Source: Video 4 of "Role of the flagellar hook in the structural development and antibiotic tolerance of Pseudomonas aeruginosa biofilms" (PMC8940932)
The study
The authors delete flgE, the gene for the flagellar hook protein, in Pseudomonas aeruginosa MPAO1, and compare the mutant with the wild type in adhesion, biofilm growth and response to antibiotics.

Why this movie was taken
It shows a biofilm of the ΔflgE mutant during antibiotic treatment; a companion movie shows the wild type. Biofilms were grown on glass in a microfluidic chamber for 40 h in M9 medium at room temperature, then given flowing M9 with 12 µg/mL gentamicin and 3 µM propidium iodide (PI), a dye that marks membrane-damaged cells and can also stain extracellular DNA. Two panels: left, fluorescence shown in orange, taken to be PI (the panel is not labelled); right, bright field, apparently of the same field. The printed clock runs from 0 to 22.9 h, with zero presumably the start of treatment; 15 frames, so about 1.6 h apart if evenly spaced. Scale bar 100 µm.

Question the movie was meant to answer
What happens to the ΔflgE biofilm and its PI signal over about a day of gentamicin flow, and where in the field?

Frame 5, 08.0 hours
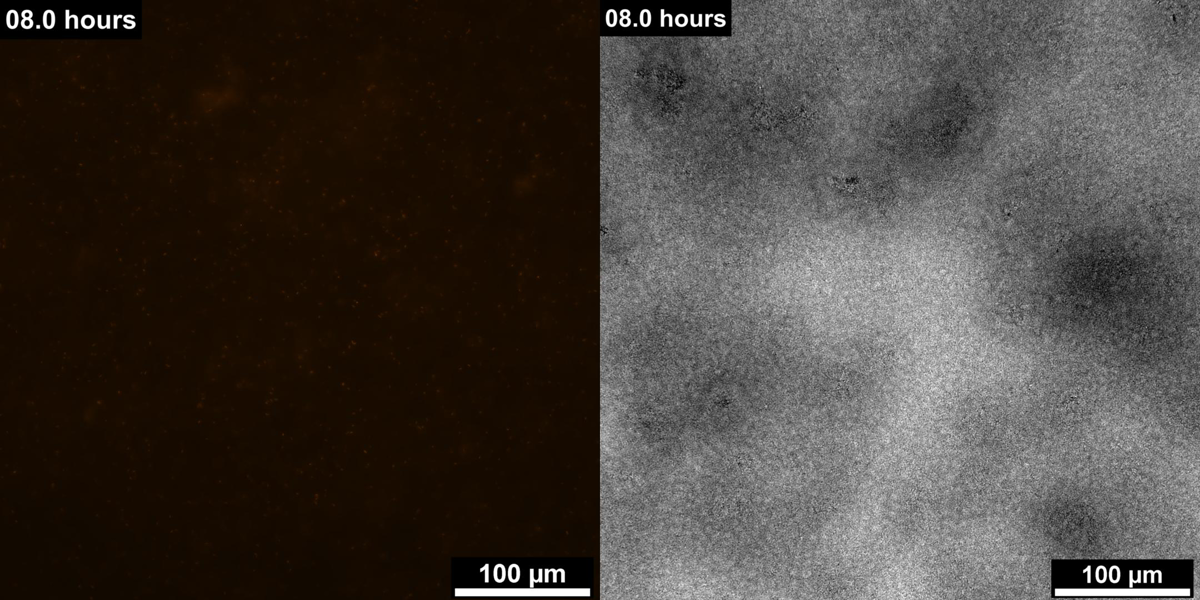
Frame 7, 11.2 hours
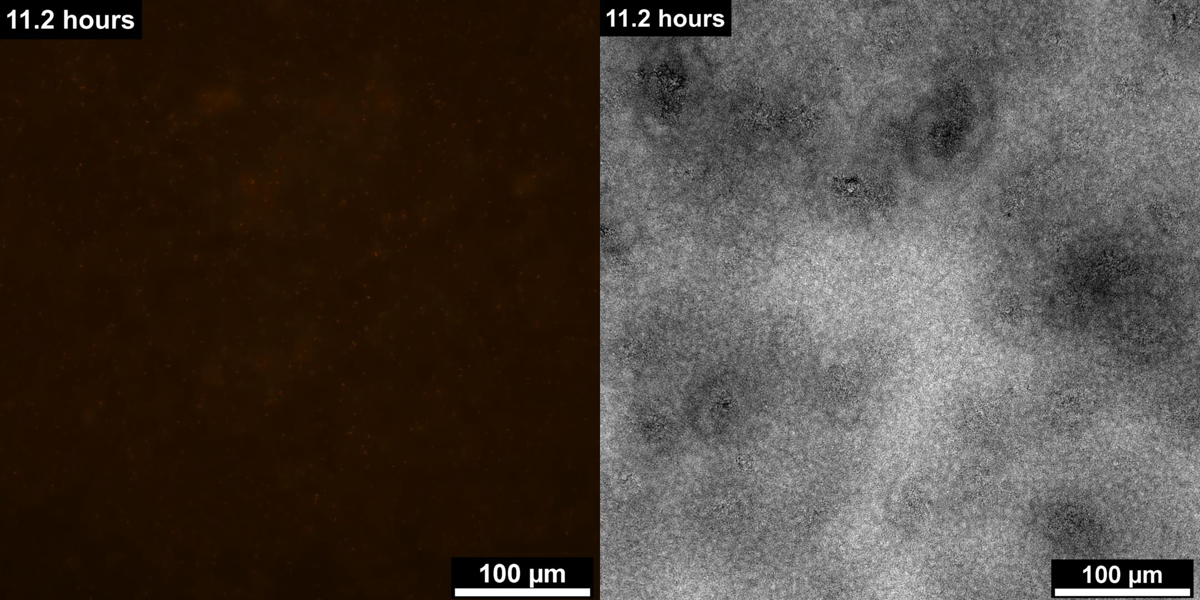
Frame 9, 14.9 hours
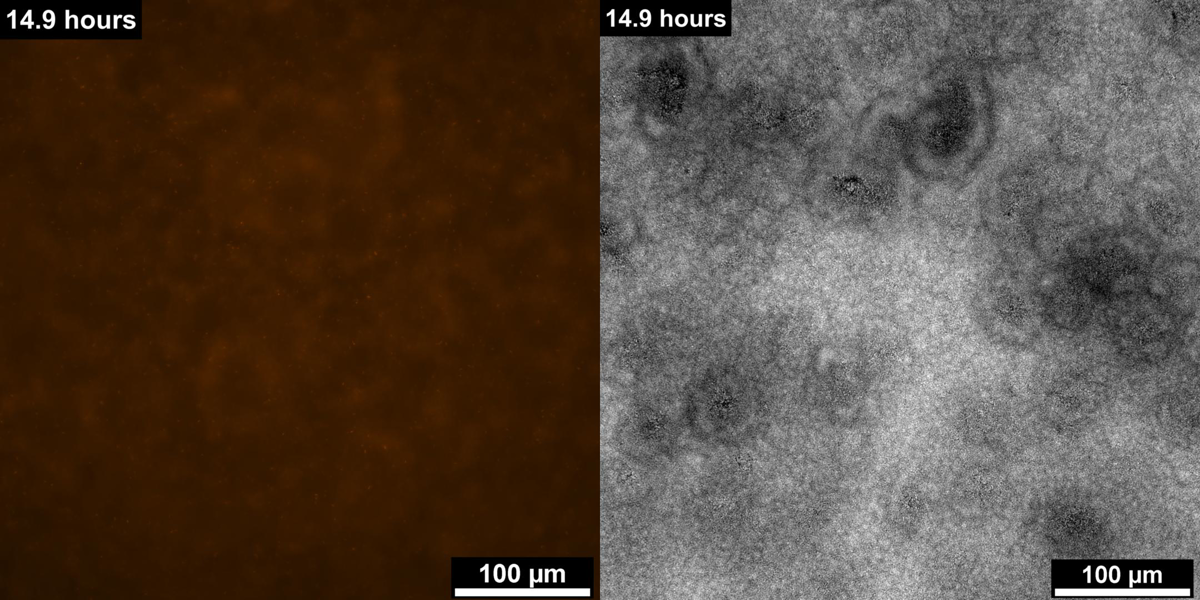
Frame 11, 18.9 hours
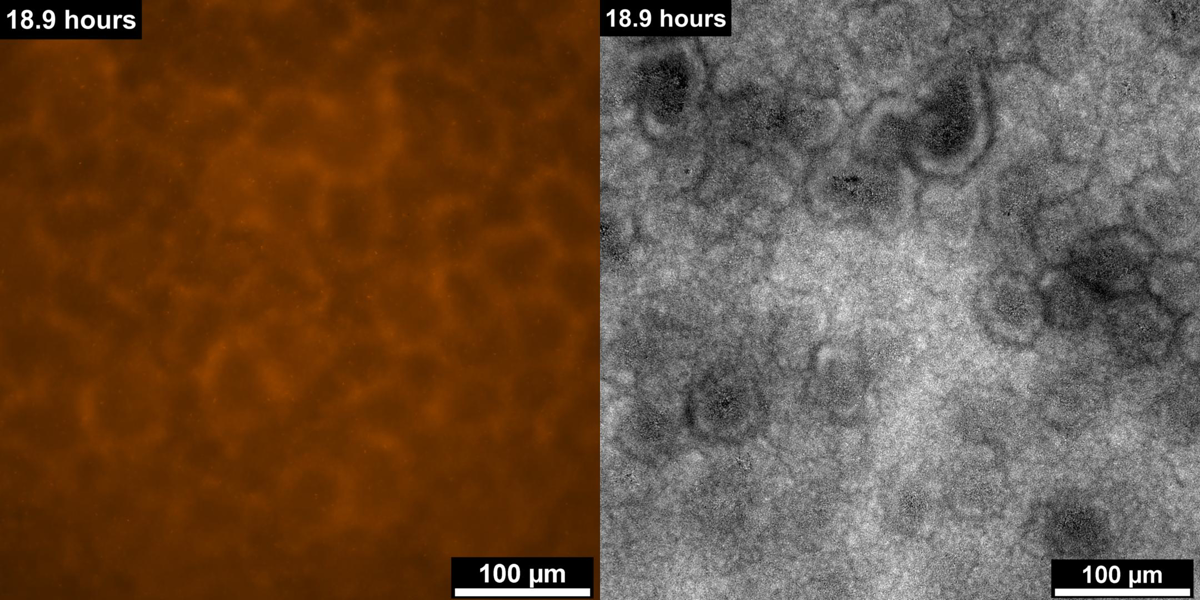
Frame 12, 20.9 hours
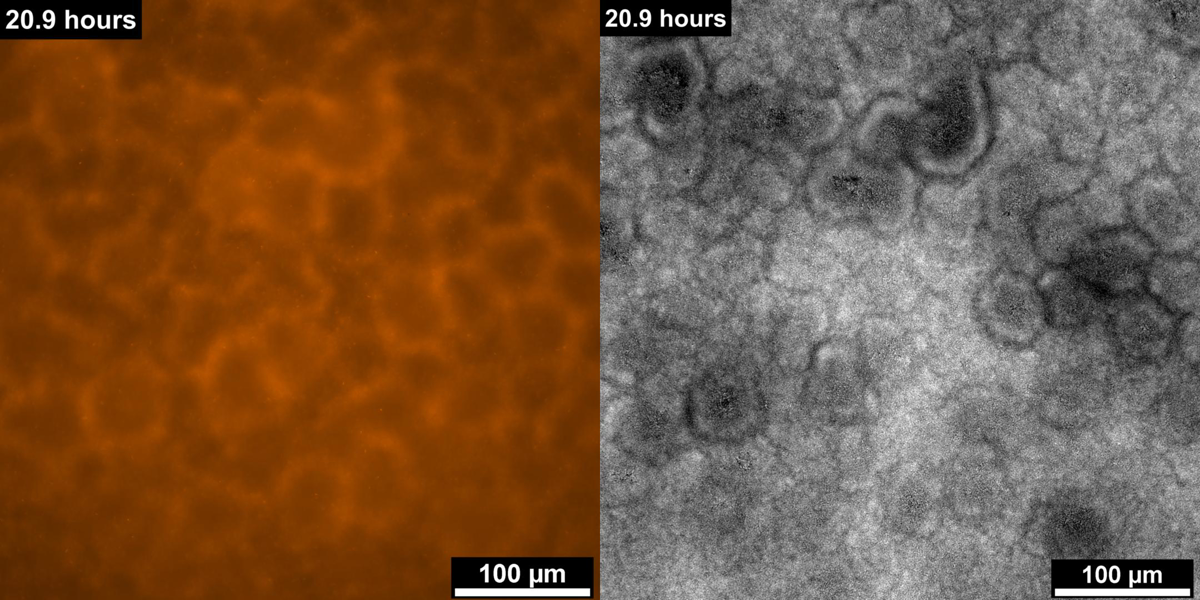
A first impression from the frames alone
Rounded compartments keep emerging during gentamicin exposure. Seen: granular texture appears by 8 h, fringes by 11.2 h, distinct lobes by 14.9-16.9 h, and fine borders spread through formerly featureless areas up to 22.9 h without detachment. Inference: cells may have continued to grow, or clusters may be swelling osmotically, loosening, compacting or separating as their matrix changes. Continued growth under an inhibitor of protein synthesis would be notable. Slow refocusing is the main rival.

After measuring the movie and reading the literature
Hidden cluster mosaic appears, probably partly through refocusing
During a day of gentamicin, a smooth-looking mutant biofilm comes to show a fixed mosaic of roughly 50-micrometre clusters with dye-marked, damaged borders, but fine details at the original focus blur as the mosaic sharpens, so slow refocusing probably explains much of its appearance, and no growth is seen.

The first reader's description holds; its suggested causes mostly do not. A dflgE biofilm that looks smooth at 0 h shows a mosaic of rounded compartments by 22.9 h of gentamicin, with no visible detachment. Contrast at border scale triples, mostly after 8 h. Using borders drawn from the final propidium image, bright field independently shows darkening in 87 of 91 compartments. The same lines are faintly pale at 0 h, beyond all 891 shifted controls, so the places probably existed before treatment. This is one field of one movie, without an untreated dflgE control for the same hours.

The decisive question is focus, and the tests came out against a purely biological change. Sixty dye-bright points chosen early, stacked without fit selection, widen from 1.31 to 2.04 px and fade sixfold between 6 and 22.9 h. Dark specks chosen early fade and blur as those chosen late sharpen, across the same period in which borders appear. Borders reverse from pale to dark, and one shared time course explains 98% of the variance. Epoch selection exaggerates the speck result, and loss of dye or haze contributes to the points fading, but slow refocusing, the first reader's own main rival, is now the leading explanation of the gradual emergence.

The mosaic itself is probably real anatomy. Bright-field and dye borders coincide, and the paper's confocal section shows a damaged shell around a live core, with labelled gentamicin at cluster surfaces. Optical change at dying rims may add to the effect. Bright field runs ahead of dye in 79 of 85 compartments at 14.9 h, but the lead shrinks under another display scaling and would also follow from focus.

Continued growth is unsupported. Borders hardly move, and dark area inside compartments falls from 0.295 to 0.233 after 2 h, while the same kind of measure detects growth in the untreated movie. Whole-field dark area does rise late, but at borders. Only one of four lobes could be tracked well in both channels, and height was not measured. Founder spacing resembles the mosaic, yet compartment density is nearly twice that of founders, so one founder per compartment is not shown.

The wild type shows no mosaic, but it forms no packed clusters. The paper publishes the movie and the endpoint shell; the text read does not describe the mosaic, and the S5 image could not be opened. Peripheral antibiotic retention is already modelled. A focus-locked z-stack with and without gentamicin is needed.

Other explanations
1. Rims and seams of pre-existing clusters really change optically as cells there die, about 0.33 as the main cause of the BF emergence. For: BF and PI borders coincide (-0.45, null sd 0.03); darker BF borders have brighter PI (rho -0.42); the source shows a PI shell round a live core. BF leads absolute PI in 79 of 85 compartments at frame 9, but the lead shrinks with display gamma (at 0.6 PI is 31% versus BF 40%), and it equally fits focus preceding dye. Against: focus tests above; both channels share one focus, so overlap does not separate the two.
2. Continued growth, about 0.04. Dark-area fraction in interiors falls 0.295 (2 h) to 0.233 (22.9 h). Against this reading: whole-field dark area is slightly higher than in frame 1 (0.246 to 0.265) and rises from 0.239 at 13.2 h, but a check places that rise at borders (0.238 to 0.336). In untreated S2 the same measure detects growth, 0.096 to 0.259 in frames 149-205. Height not measured; focus change affects these values. The paper says untreated dflgE stagnates too.
3. Swelling, compaction or separation, about 0.05: borders do not travel, but only 1 of 4 lobes could be tracked in both channels, and whole-window matching is insensitive to clusters swelling in place.
4. Light absorption by bound PI, about 0.03: BF change per unit PI is fourfold weaker at broad scales.

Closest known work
Nearest: PMC8940932 (source, opened): same strain and drug, PI shell round a live core and surface-held gentamicin at endpoint. Left as new: the PI-edged mosaic across a confluent field, in one movie; its timing is confounded by focus.
PMC10666002 (opened, passages): model of antibiotic sequestration at the periphery of P. aeruginosa microcolonies; same spatial logic, no time-lapse of borders.
PMC12153314 (opened, passages): flgE and fliC deletions raise tobramycin tolerance; fliC loss and aggregation; cites the source for reduced penetration; no border emergence in passages read.
PMC6533273 (opened, passages): sub-inhibitory tobramycin raises biovolume and eDNA; different regime.
Search abstracts only: PMC9253323 (tobramycin held at periphery), PMC7070081 (founder microcolonies, S. mutans), PMC10100978 (fliC and biofilm-specific gentamicin tolerance).

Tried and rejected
Speck-depth focus test: several specks matched marks in the WT movie, so it was discarded. Single-speck and fitted-puncta test: gave an apparently stable width, but only 8 of 40 puncta could still be fitted at the end, and all detected puncta widened 1.25 to 2.28 px; replaced by unselected stacks, which favour refocusing and reversed my first ranking. WT puncta also widen (1.33 to 1.93 px), so widening is not specific to this movie. PI-first ordering from relative contrast was discarded for absolute PI. Founder spacing: nearest-neighbour 36 um versus 35-39 um in S2 at 18-25 h, but density is 5.6 versus 2.9-3.2 per 10,000 um2, so one founder per compartment is not shown. Border timing versus initial darkness: none (rho -0.03). At 0 h PI was slightly dimmer, not brighter, at the future borders.

